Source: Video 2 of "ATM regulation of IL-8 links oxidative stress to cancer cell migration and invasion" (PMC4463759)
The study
The authors use cultured human breast cancer cell lines to test what ATM, mutant p53 and oxidative stress do in cell migration and invasion, with wound-healing assays, impedance-based assays and tracking of single live cells.

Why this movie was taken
It is the treated half of a pair; Video 1 shows untreated cells. MDA-MB-231 cells, a highly metastatic line, were plated in a glass dish and treated with 10 mM N-acetylcysteine (NAC), a reducing agent used to inhibit oxidative stress. Single cells were followed so that movement could be judged separately from proliferation. Single panel, cells in grey, apparently transmitted light (the mode is not stated; the microscope was an Olympus FV1000 confocal). Coloured dots and lines are not fluorescence: they are tracks added in ImageJ manual tracking, one colour per cell, with the line showing the path so far. One image every 15 min for 6 h (25 frames). No clock or scale bar is visible in the frames supplied.

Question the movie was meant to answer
How do individual cells move over 6 h in the presence of NAC, compared with untreated cells?

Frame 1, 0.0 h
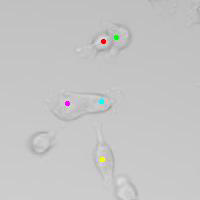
These are MDA-MB-231 breast cancer cells, sparse on glass, but not solitary: four of the five tracked cells start in two touching pairs, so neighbours as well as the glass can steer them. The line is known to be mesenchymal, with little E-cadherin, so neighbours hold each other weakly. Such cells normally advance by polymerising actin into a thin front, gripping the substrate through integrins, and pulling up the rear with actomyosin. Reactive oxygen species can feed into this cycle, for example by reversibly inactivating protein-tyrosine phosphatases (PMC5587708), which may favour Src and focal adhesion kinase signalling, and they can also activate ATM directly through a disulfide link (PMC10530080). NAC supplies cysteine for glutathione and lowers oxidative stress, so the experiment asks how much the cells move when that input is reduced.

The cells begin in mixed states of spreading and polarity. The spindle-shaped tracked cell is clearly polarised, extending a narrow process toward a broad, flattened body that carries two tracks, probably two cells pressed together, although I cannot resolve a boundary. Above them, two compact tracked cells touch, one with a thin process that could be a protrusion or a retraction tail. An untracked neighbour is nearly round, perhaps poorly spread or near division. The tracks are still single points, so this frame shows shape but not speed, and any NAC effect needs the untreated movie.

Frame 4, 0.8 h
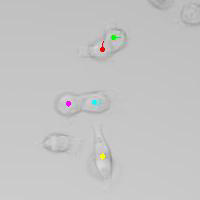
Under NAC the cells still polarise and crawl, though unevenly. The nearly round untracked cell now has a tapered rear and a faint, thin veil facing the spindle cell, and it has moved about two-thirds of a body length that way. It was therefore probably just compact, not entering division. The cells entering at the upper edge send in thin sheets before their bodies, as expected if actin assembly pushes the front and contraction brings the body after it.

The tracked cells travel less. The broad body has drawn in its flat margins, mostly between 0.2 and 0.5 h, into two lobes with a waist, supporting two cells in contact; higher actomyosin tension or weakened adhesion could explain this. The compact pair shifts and pivots while staying in contact, and the spindle cell moves slightly forward, then back. An untracked neighbour reached its rear and became a faint shape there, probably by spreading over or under it, though it may be loosely attached and out of focus.

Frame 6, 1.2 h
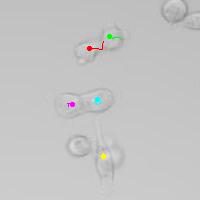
The cells are now cycling visibly between spreading and contraction, and only some convert this into travel. The untracked cell beside the spindle cell first stretches, its veil reaching forward while its tapered rear holds on, then its rear jumps forward nearly a body length between 1.0 and 1.2 h and it rounds up. This fits rear adhesions failing under actomyosin tension; contact with the spindle cell may add to the rounding, so division need not be invoked.

In the upper pair, one cell follows its thin process away from its partner, identifying that process as a leading protrusion. It narrows their contact and leaves its partner almost still.

The round lobe of the joined cells flattens again with little displacement, so its earlier contraction was reversible. The spindle cell stays put, pulling out thin processes at both ends, while the blurred neighbour shifts to its other flank, supporting passage over or under it.

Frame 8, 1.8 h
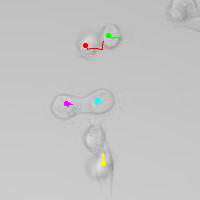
The cells stay active under NAC, but much of their work goes into changing shape and shifting against neighbours. The rounded untracked cell moves to the spindle cell's forward process while still round at 1.5 h, then elongates alongside it by 1.8 h. This respreading argues further against division; the neighbour's process may be guiding it.

The spindle cell's body slides rearward while thin processes persist at both ends, probably because contraction shifts it between anchored ends, perhaps helped by a push from the newcomer. The blurred neighbour crosses back to its original flank, more like a loosely attached cell perched on top than one crawling beneath.

In the joined cells, one lobe moves outward while the other holds, stretching the waist without breaking it.

The upper migrating cell withdraws its protrusion, rounds and blurs, probably lifting partly from the glass. Its body settles back toward its partner although its track point moves away, so this step overstates its migration.

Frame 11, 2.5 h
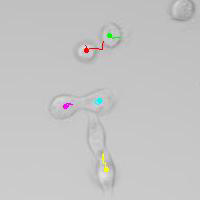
The newcomer now turns its respreading into a directed advance, while the spindle cell gives up that ground. By 2.0 h the newcomer is elongated, and between 2.2 and 2.5 h its front reaches the joined cells. Over the same steps the spindle cell loses its long forward process and its body slides further rearward. This resembles contact inhibition of locomotion, in which contact collapses a protrusion, but simple pulling from its rear anchors could do the same. The blurred neighbour crosses to the other flank and back within these steps, supporting loose attachment.

In the joined cells the waist thins as the lobes edge apart, and one outer margin fades by 2.5 h, probably a flattening lamella pulling on the contact.

The upper migrating cell throws out an irregular bulge at 2.0 h that is gone by 2.2 h, possibly pressure-driven blebbing, and stays round. The cell at the upper edge loses its thin sheets and becomes a sharp sphere between 2.0 and 2.2 h. What looks like the same cell was already a sharp sphere at 1.2 h and had spread again by 1.5 h, so repeated contraction or weak grip explains this rounding better than mitosis, although I cannot see chromosomes.

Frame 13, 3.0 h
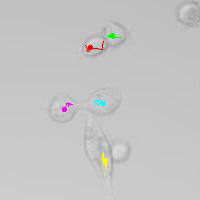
The spindle cell recovers the ground it had given up, re-extending a thin forward process along the newcomer by 2.8 h and shifting its body forward by 3.0 h. Any contact inhibition was therefore brief, and weak adhesion probably lets the two slide side by side. The newcomer stops advancing at the joined cells and broadens.

The loosely attached neighbour rolls or drifts off to the opposite flank as a distinct sphere, leaving the spindle cell slimmer and less refractile. It was probably lying over that cell at 2.5 h, so some of the rearward body slide I described may have been its overlap.

In the joined cells, the lobes round and separate further, drawing the waist into a faint tether. Opposing traction fits; late separation of daughters is also possible.

The upper migrating cell elongates back toward its partner between 2.8 and 3.0 h, restoring broad contact and cancelling part of its travel. The partner turns angular, probably respreading. The upper-edge sphere shifts sideways without dividing, leaving its state unresolved.

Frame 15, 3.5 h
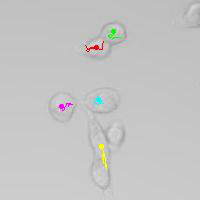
The newcomer now reverses: between 3.0 and 3.2 h it leaves the joined cells and reappears as a rounded body on the spindle cell's rear flank, more than a body length back, then elongates there by 3.5 h. Loss of its front adhesions and recoil would fit so fast a shift, perhaps triggered by contact. The spindle cell keeps its forward process, and its body slides and widens into the vacated space. The two cells overlap, so identities across this step are likely, not certain.

The loosely attached sphere moves forward along the spindle cell and elongates with faint fringes, probably gripping its surroundings.

In the upper pair, the partner's angular shape gives way to a round one by 3.2 h, so any respreading was brief; the migrating cell still backtracks toward it. The upper-edge sphere flattens along one side and shows a faint veil as it leaves view, favouring detachment and respreading over mitosis. The joined cells barely move, their tether now very faint.

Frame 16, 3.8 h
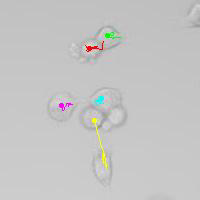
The forward cell of the overlapping spindle pair makes an abrupt jump. At 3.5 h it is stretched between a front process at the joined cells and a rear overlapping its neighbour; by 3.8 h it is a sphere against the nearer joined cell, its body displaced by about one rounded-cell diameter, leaving a separate tapered cell behind. Its rear grip probably failed and cortical tension drew the body to its front anchor, so this is recoil more than steady crawling. The small round body beside it could be a bleb or retracted remnant.

The cell left behind hardly moves in this step, so the jump is most simply a real displacement of the forward cell and not the track switching between neighbours. Which of the two is the original spindle cell still depends on the earlier overlap between 3.0 and 3.2 h, where their outlines could not be separated.

The loosely attached sphere ends up against the same joined cell, perhaps dragged along. Above, the migrating cell turns outward again with irregular bulges, probably blebs, and its partner follows with a tapered rear. The upper-edge cell grows more angular, further favouring respreading over mitosis.

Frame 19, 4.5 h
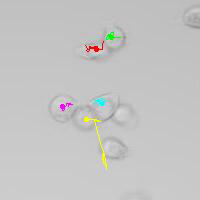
The cell left behind at the previous step now makes the clearest directed move. It loses its taper and jumps forward as a sphere against the tracked spindle cell by 4.0 h, probably by recoil after its rear grip failed. It then pushes a blunt lobe away from that contact by 4.2 h, and by 4.5 h its body has followed and separated, with a faint fringe at the outward end. This collision, repolarisation and departure resembles contact inhibition of locomotion, though one event cannot prove it.

The tracked spindle cell stays round and wedges between the joined cells, so it shifts without visible polarised crawling. The joined cells taper toward each other along their tether through 4.2 h, suggesting it still bears tension; the sphere then obscures it. The loosely attached sphere moves around their outer flank.

Above, the migrating cell's bulges are gone by 4.2 h, as transient blebs would be, and it elongates while its partner rounds and shifts away. The upper-edge cell spreads sheets, then withdraws them by 4.5 h.

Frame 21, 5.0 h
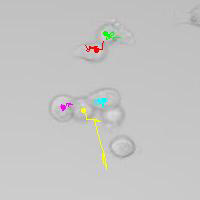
The departing cell cannot sustain its escape. It moves outward only a little by 4.8 h while its leading fringe shrinks, then becomes a smooth, compact body by 5.0 h and stalls. Loss of actin-driven protrusion or grip would fit, so the response resembling contact inhibition did not become persistent migration.

In the cluster, the tracked spindle cell stays rounded and moves deeper between the formerly joined cells. The nearer one loses its corner and shifts away as the loosely attached sphere tucks partly under or over its margin. Crowding may help push it; its track point dips and returns, missing much of this body shift. The other barely moves.

Above, the partner changes most abruptly: round at 4.8 h, by 5.0 h it has a broad, faint veil and small bulges away from the migrating cell, while its body shifts the opposite way. Rapid lamellar spreading, perhaps with blebbing, has not yet pulled the body along. The migrating cell keeps its taper but hardly travels. The upper-edge cell leaves thin processes behind as it exits, probably retraction fibres.

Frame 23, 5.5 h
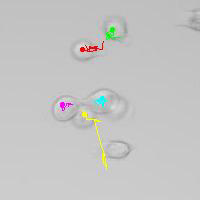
The upper two cells now part, each drawing itself up before moving away. By 5.2 h the partner's veil has collapsed and both cells are round; by 5.5 h the partner has moved toward the side where its veil had spread, and the migrating cell has travelled the opposite way, trailing a taper toward their lost contact. Renewed actomyosin traction against weak cell-cell adhesion would explain this, with repulsion on contact possible.

The joined cells never fully separated: the spindle cell slides out from between them, exposing a clear bridge with both bodies tapering into it. My "formerly joined" was premature. The bridge appears to bear tension, but could be an adhesive tether or a persistent daughter-cell link. The spindle cell's track point understates its body shift.

The stalled lone cell reverses its polarity: the side that trailed during its escape opens a blunt, faint margin by 5.2 h and the body creeps back that way, while its former leading end becomes a pointed, probably rear, end. The upper-edge cell's processes fade and return as its body re-enters, making retraction fibres alone less likely.

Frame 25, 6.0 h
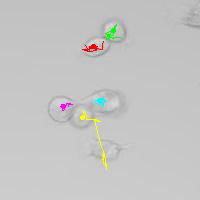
The upper two cells undo their separation, so any repulsion between them was brief. The migrating cell pulls in its taper by 5.8 h while its partner moves further off; by 6.0 h both have come back and touch, the migrating cell elongated toward the contact. Recoil along an unseen tether or renewed protrusion could explain this.

The lone cell now completes a crawling step, but back against its earlier escape: its faint margin spreads by 5.8 h, then by 6.0 h the body has followed about half a length and flattened, leaving a thin process at the rear, probably a retraction fibre. It can polarise and pull, yet does not hold one direction.

The joined cells keep their bridge as the outer one edges away, and the loosely attached sphere merges into the other's outline.

After 6 h in NAC, protrusion and contraction persist, but four tracks stay within about a body length of their starts. The spindle cell's track ends about two rounded-cell diameters away, over half of that distance equal to a single jump, and the earlier overlap leaves its identity unsure. The mobile lone cell is untracked. Whether NAC reduced migration needs the untreated movie.

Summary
MDA-MB-231 cells are known to crawl by actin-driven protrusion, integrin grip and actomyosin contraction of the rear. Under NAC this machinery still cycles, but most of it goes into shape change and shifting against neighbours. The broad joined body loses its flat margins and becomes two lobes with a waist by 0.5 h, and stretches that waist into a thin tether by about 3.0 h. It remains as a bridge at 6.0 h. An untracked newcomer advances along the spindle cell to the joined cells by 2.5 h, then probably reverses around 3.2 h, in an overlap where the two cells cannot be told apart with certainty. Between 3.5 and 3.8 h the forward cell snaps into a sphere, probably by recoil after its rear released. The cell left behind leaps forward by 4.0 h, moves away by 4.5 h, stalls, then reverses its polarity and crawls back with a spreading front by 6.0 h. The upper pair repeatedly separates and rejoins, ending in contact. No division is clearly seen.

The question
Under NAC, individual cells remain active but mostly make short, reversing moves. Comparing 0.0 with 6.0 h, the joined cells and upper pair each finish within about half a rounded-cell diameter of their starts, despite tangled paths. The spindle cell's track ends about two diameters away, over half of that distance equal to one jump between 3.5 and 3.8 h. Total paths are about 2 to 5 diameters. In Video 1, the untreated cells draw paths of roughly 6 to 10 diameters and four of five end about two or more diameters from their starts, one reaching the edge of the field. This assumes equal magnification, as the similar rounded cells suggest. The pair therefore agrees with less migration in NAC, but it is five tracks against five, some untreated tracks also pass through clumps where identity is unsure, and the most mobile treated cell is untracked. Whether NAC acts through oxidative stress or ATM cannot be judged from these movies.

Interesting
1. The joined cells become rounder yet keep a bridge for hours. It could be a persistent daughter-cell link or an adhesive tether; I am confident it persists, unsure what it is. Midbody and tubulin staining, earlier lineage imaging and dye transfer would help distinguish these.

2. Several cells become compact, and the largest displacements come as sudden jumps, suggesting unstable adhesion. Untreated cells in Video 1 also round up, clump and make long steps, more often than here, so these behaviours are not specific to NAC; what differs is how seldom treated cells turn them into travel. Why is a guess, since thiol chemistry or acidity could alter grip. Paxillin imaging at one-minute intervals, with untreated and pH-matched controls and an antioxidant that is not a thiol, would test it.

3. Cells sometimes withdraw or depart after contact, as the lone cell does at 4.0–4.5 h, but others stay together or return, and the lone cell itself later turns back. Contact inhibition may be weak or short-lived; confidence is low because there are few events. Scoring many two-cell collisions with labelled nuclei, with and without NAC, would test it.

